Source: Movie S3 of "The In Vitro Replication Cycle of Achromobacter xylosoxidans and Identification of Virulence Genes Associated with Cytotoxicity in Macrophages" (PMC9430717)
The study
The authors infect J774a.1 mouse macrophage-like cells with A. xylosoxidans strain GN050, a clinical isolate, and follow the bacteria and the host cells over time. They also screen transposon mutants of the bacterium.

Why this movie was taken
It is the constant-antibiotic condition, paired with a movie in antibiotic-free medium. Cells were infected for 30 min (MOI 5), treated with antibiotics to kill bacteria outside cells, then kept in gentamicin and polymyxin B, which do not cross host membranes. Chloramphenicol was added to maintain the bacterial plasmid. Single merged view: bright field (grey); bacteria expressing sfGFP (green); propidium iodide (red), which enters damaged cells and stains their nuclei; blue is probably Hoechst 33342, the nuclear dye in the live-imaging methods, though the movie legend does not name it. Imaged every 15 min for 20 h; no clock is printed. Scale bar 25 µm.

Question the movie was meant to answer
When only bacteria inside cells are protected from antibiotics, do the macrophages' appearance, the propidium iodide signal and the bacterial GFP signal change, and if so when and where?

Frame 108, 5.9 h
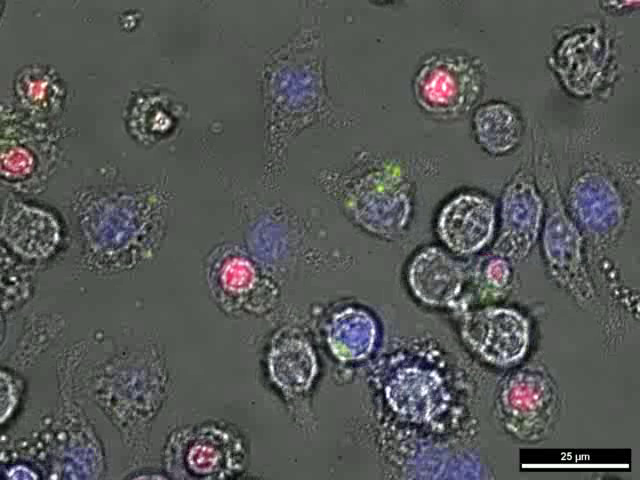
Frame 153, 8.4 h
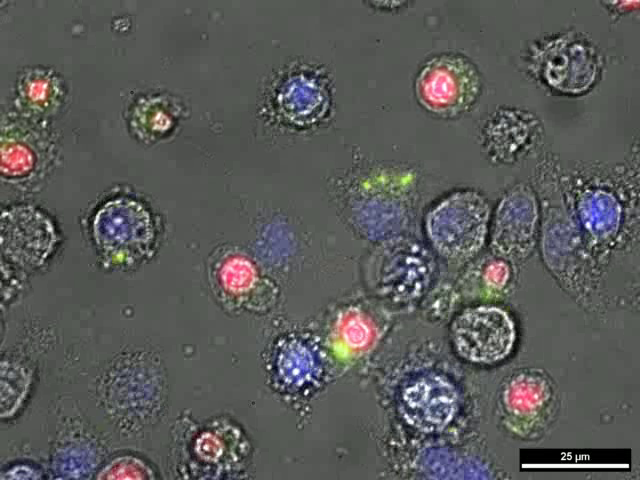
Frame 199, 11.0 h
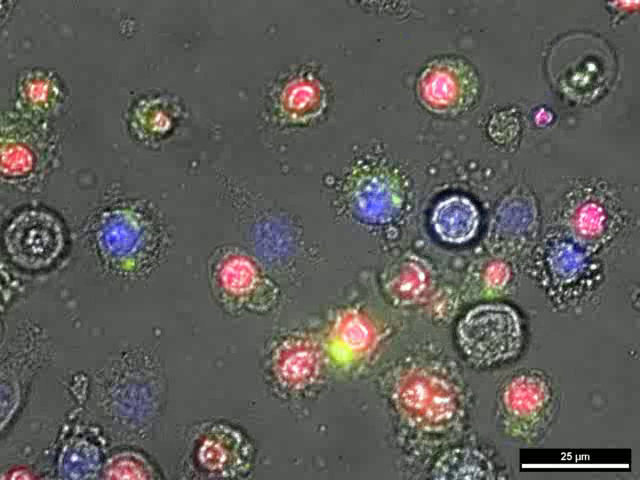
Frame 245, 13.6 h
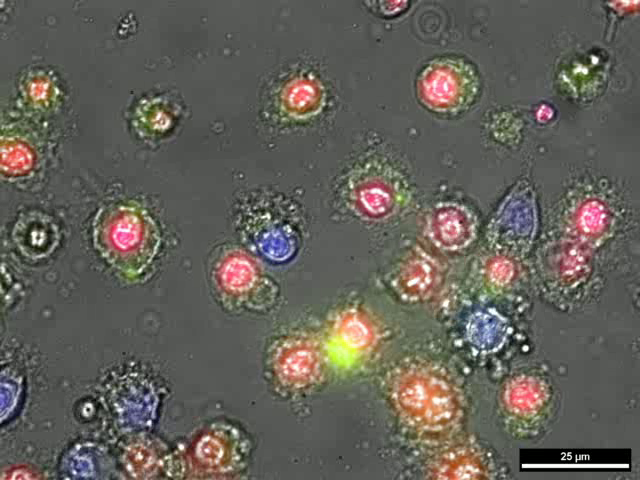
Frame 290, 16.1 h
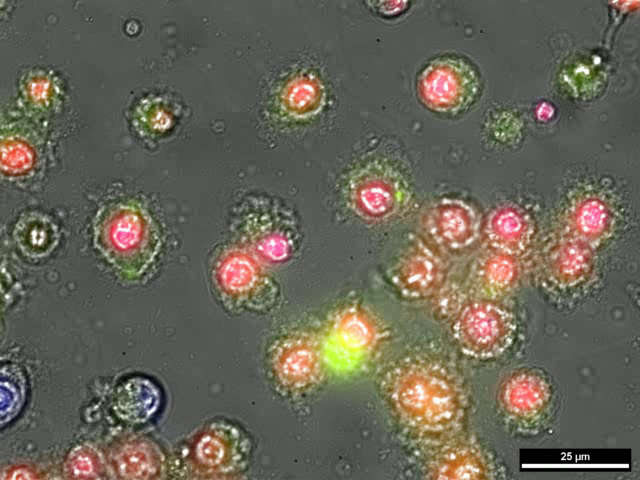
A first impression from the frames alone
One bacterial focus starts in an apoptosis-like host and then expands for over 13 h after the host becomes permeable to dye. Seen: the single sfGFP spot brightens more than twofold between 5.0 and 5.9 h, while the host is blebbed but still excludes propidium iodide. The patch then widens from about 3 µm (8.4 h) to 13–14 µm (20.0 h), staying compact and round, with no sign of an arrest when propidium iodide enters at 6.6 h. Its area doubles roughly every 2.5–3.5 h; if the patch is three-dimensional, volume would double faster. Inference: bacteria multiply in or around a corpse that should admit gentamicin and polymyxin B. A rare resistant or tolerant founder, an aggregate, or a local niche are all possible. The compactness of a motile species suggests an adherent or trapped colony. Saturation and glow exaggerate the size.

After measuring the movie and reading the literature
Bacterial colony grows beside dead macrophage despite antibiotics
In a movie the authors use to show that bacteria do not multiply under constant antibiotics, one small cluster (of three infected cells followed) grows beside a dead, leaky macrophage into a dense ball about 7.5 micrometres wide; why it escapes the drugs was not tested.

What is untested comes first: nothing was recovered from this focus, GN050's drug sensitivities were not found, and antibiotic entry into the corpse was not measured. The cause below is inference, from one event in one field.

A. xylosoxidans kills macrophages from inside. In the paper's model the bacteria survive in a vacuole, the host lyses, and escapees multiply outside. Gentamicin plus polymyxin B should stop the last step, and the authors state that GFP does not increase under constant antibiotic. This movie contains an exception: one growing focus, in one of three GFP-bearing hosts followed.

A faint GFP spot lies in the tail of a macrophage at 5 h. The cell rounds and blebs, and its nucleus takes up propidium iodide from 6.7 h. In the fluorescence movie of the same field the saturated core then widens from 0.75 µm at 10 h to 7.5 µm at 20 h. Edge width is nearly constant and the outline changes, so a body is enlarging, not only glow. Apparent area doubling is 1.6-2.3 h depending on threshold. The first reader's 13-14 µm is inflated by display gain, and the earlier brightening coincides with rounding and partly reverses, so growth before permeability is not shown.

Without antibiotic, similar compact balls enlarge beside dead nuclei, so the shape needs no special trapping. The rate is of the same order: slower early (1.57 against 1.15-1.28 h), comparable later (1.87 against 1.96 and 2.88 h). In the other two hosts followed under antibiotic, spots faded or dwindled to one that did not grow. A corpse is thus not sufficient for growth. But that fading began before dye entry in both cells, so it does not cleanly show killing once the host leaks.

I favour, at about even odds, a founder resistant to polymyxin B. Aminoglycosides are regarded as innately inactive in this species, and polymyxin heteroresistance is common in clinical isolates. Shelter in a surviving compartment or debris, or a tolerant aggregate, remain possible; the slower early growth would suit them.

The paper does not report the event. Fig 1F's later stills match this field, cropped away from the colony, and its whole-field GFP is flat. The focus region holds about a fifth of the field's green at the end, so averaging could hide it. The statement holds for the bulk of bacteria, not for all. The nearest opened precedent is M. tuberculosis growing as a clump in dead macrophages. What is left as new is one unreported instance in this species and drug condition.

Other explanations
1. Local shelter (surviving vacuole, or debris/DNA binding polymyxin), about 25%. For: starts inside the host, stays by its corpse, early growth somewhat slower than drug-free. Against: 2 of 2 comparison hosts show no growth, and a vacuole of 7.5 µm is unlikely. PI entry does not prove antibiotic entry.
2. Tolerant dense aggregate, about 15%. For: compact and round. Against: starting spot only about 2.5 µm (blur-limited); antibiotic-free foci are equally compact, so compactness is no special sign.
3. Display, blur or brightening artefact, under 5%. Against: near-constant edge width, changing outline. It does explain the 13-14 µm and much of the surrounding glow.
4. GFP accumulation without division, under 3%. Against: tenfold widening of the body at the saturation threshold.
5. An extracellular bacterium settled on the corpse, a few per cent. A faint spot lies in the host's tail at 5.0 h, before PI entry, but one focal plane cannot prove it was inside.

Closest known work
NEAREST: PMC5319838 (opened): M. tuberculosis grows as a clump in dead macrophages, 90 of 92 corpses positive by live imaging. Same: clump growth tied to a dye-permeable corpse. Differs: slow species, growth the rule, not in a gentamicin/polymyxin condition. Left as new: one instance in A. xylosoxidans under constant gentamicin and polymyxin B, against the source's statement; no new mechanism.
PMC9430717 (source, opened): growth after lysis without antibiotic; denies GFP increase with it.
PMC9927164 (opened): polymyxin B resistance and heteroresistance common in clinical Achromobacter; selected subpopulations withstand 200 µg/mL. Likely mechanism; no host cell; GN050 not in the passages returned.
PMC8996194 (opened): aminoglycosides innately inactive in A. xylosoxidans (AxyXY-OprZ); colistin susceptibility 22%.
PMC10353400 (opened for MIC terms): GN050 in mice; no such MIC returned.
Abstracts only: PMC5350509 (M. tuberculosis in necrotic macrophages); PMC11825101 and PMC9765609 (intracellular P. aeruginosa persisting).

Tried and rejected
Brightening at 5.0-5.9 h as growth before PI entry: rejected (jump, then fall, with rounding and shift). Diameter from the merged view: rejected, inflated. Brightening-only explanation: rejected by edge width. Whole-field green: confounded by PI bleed-through and dead-cell glow. Background-subtracted total in a 20-px disc: saturates and drops at 20 h (144517 to 119278) because the surrounding ring brightens, so not used for growth. The 'left-lower corpse' trace read the scale bar and was discarded; the 'right small' trace held no clear focus. Antibiotic-free focus D (0.52 h, 4 points) was too short to use, and focus B's area dips once (191 to 173). Two late dots below the focus (from about 17 h) do not visibly multiply; whether they are live escapees is undecidable. Searches returned no direct precedent among the titles shown.

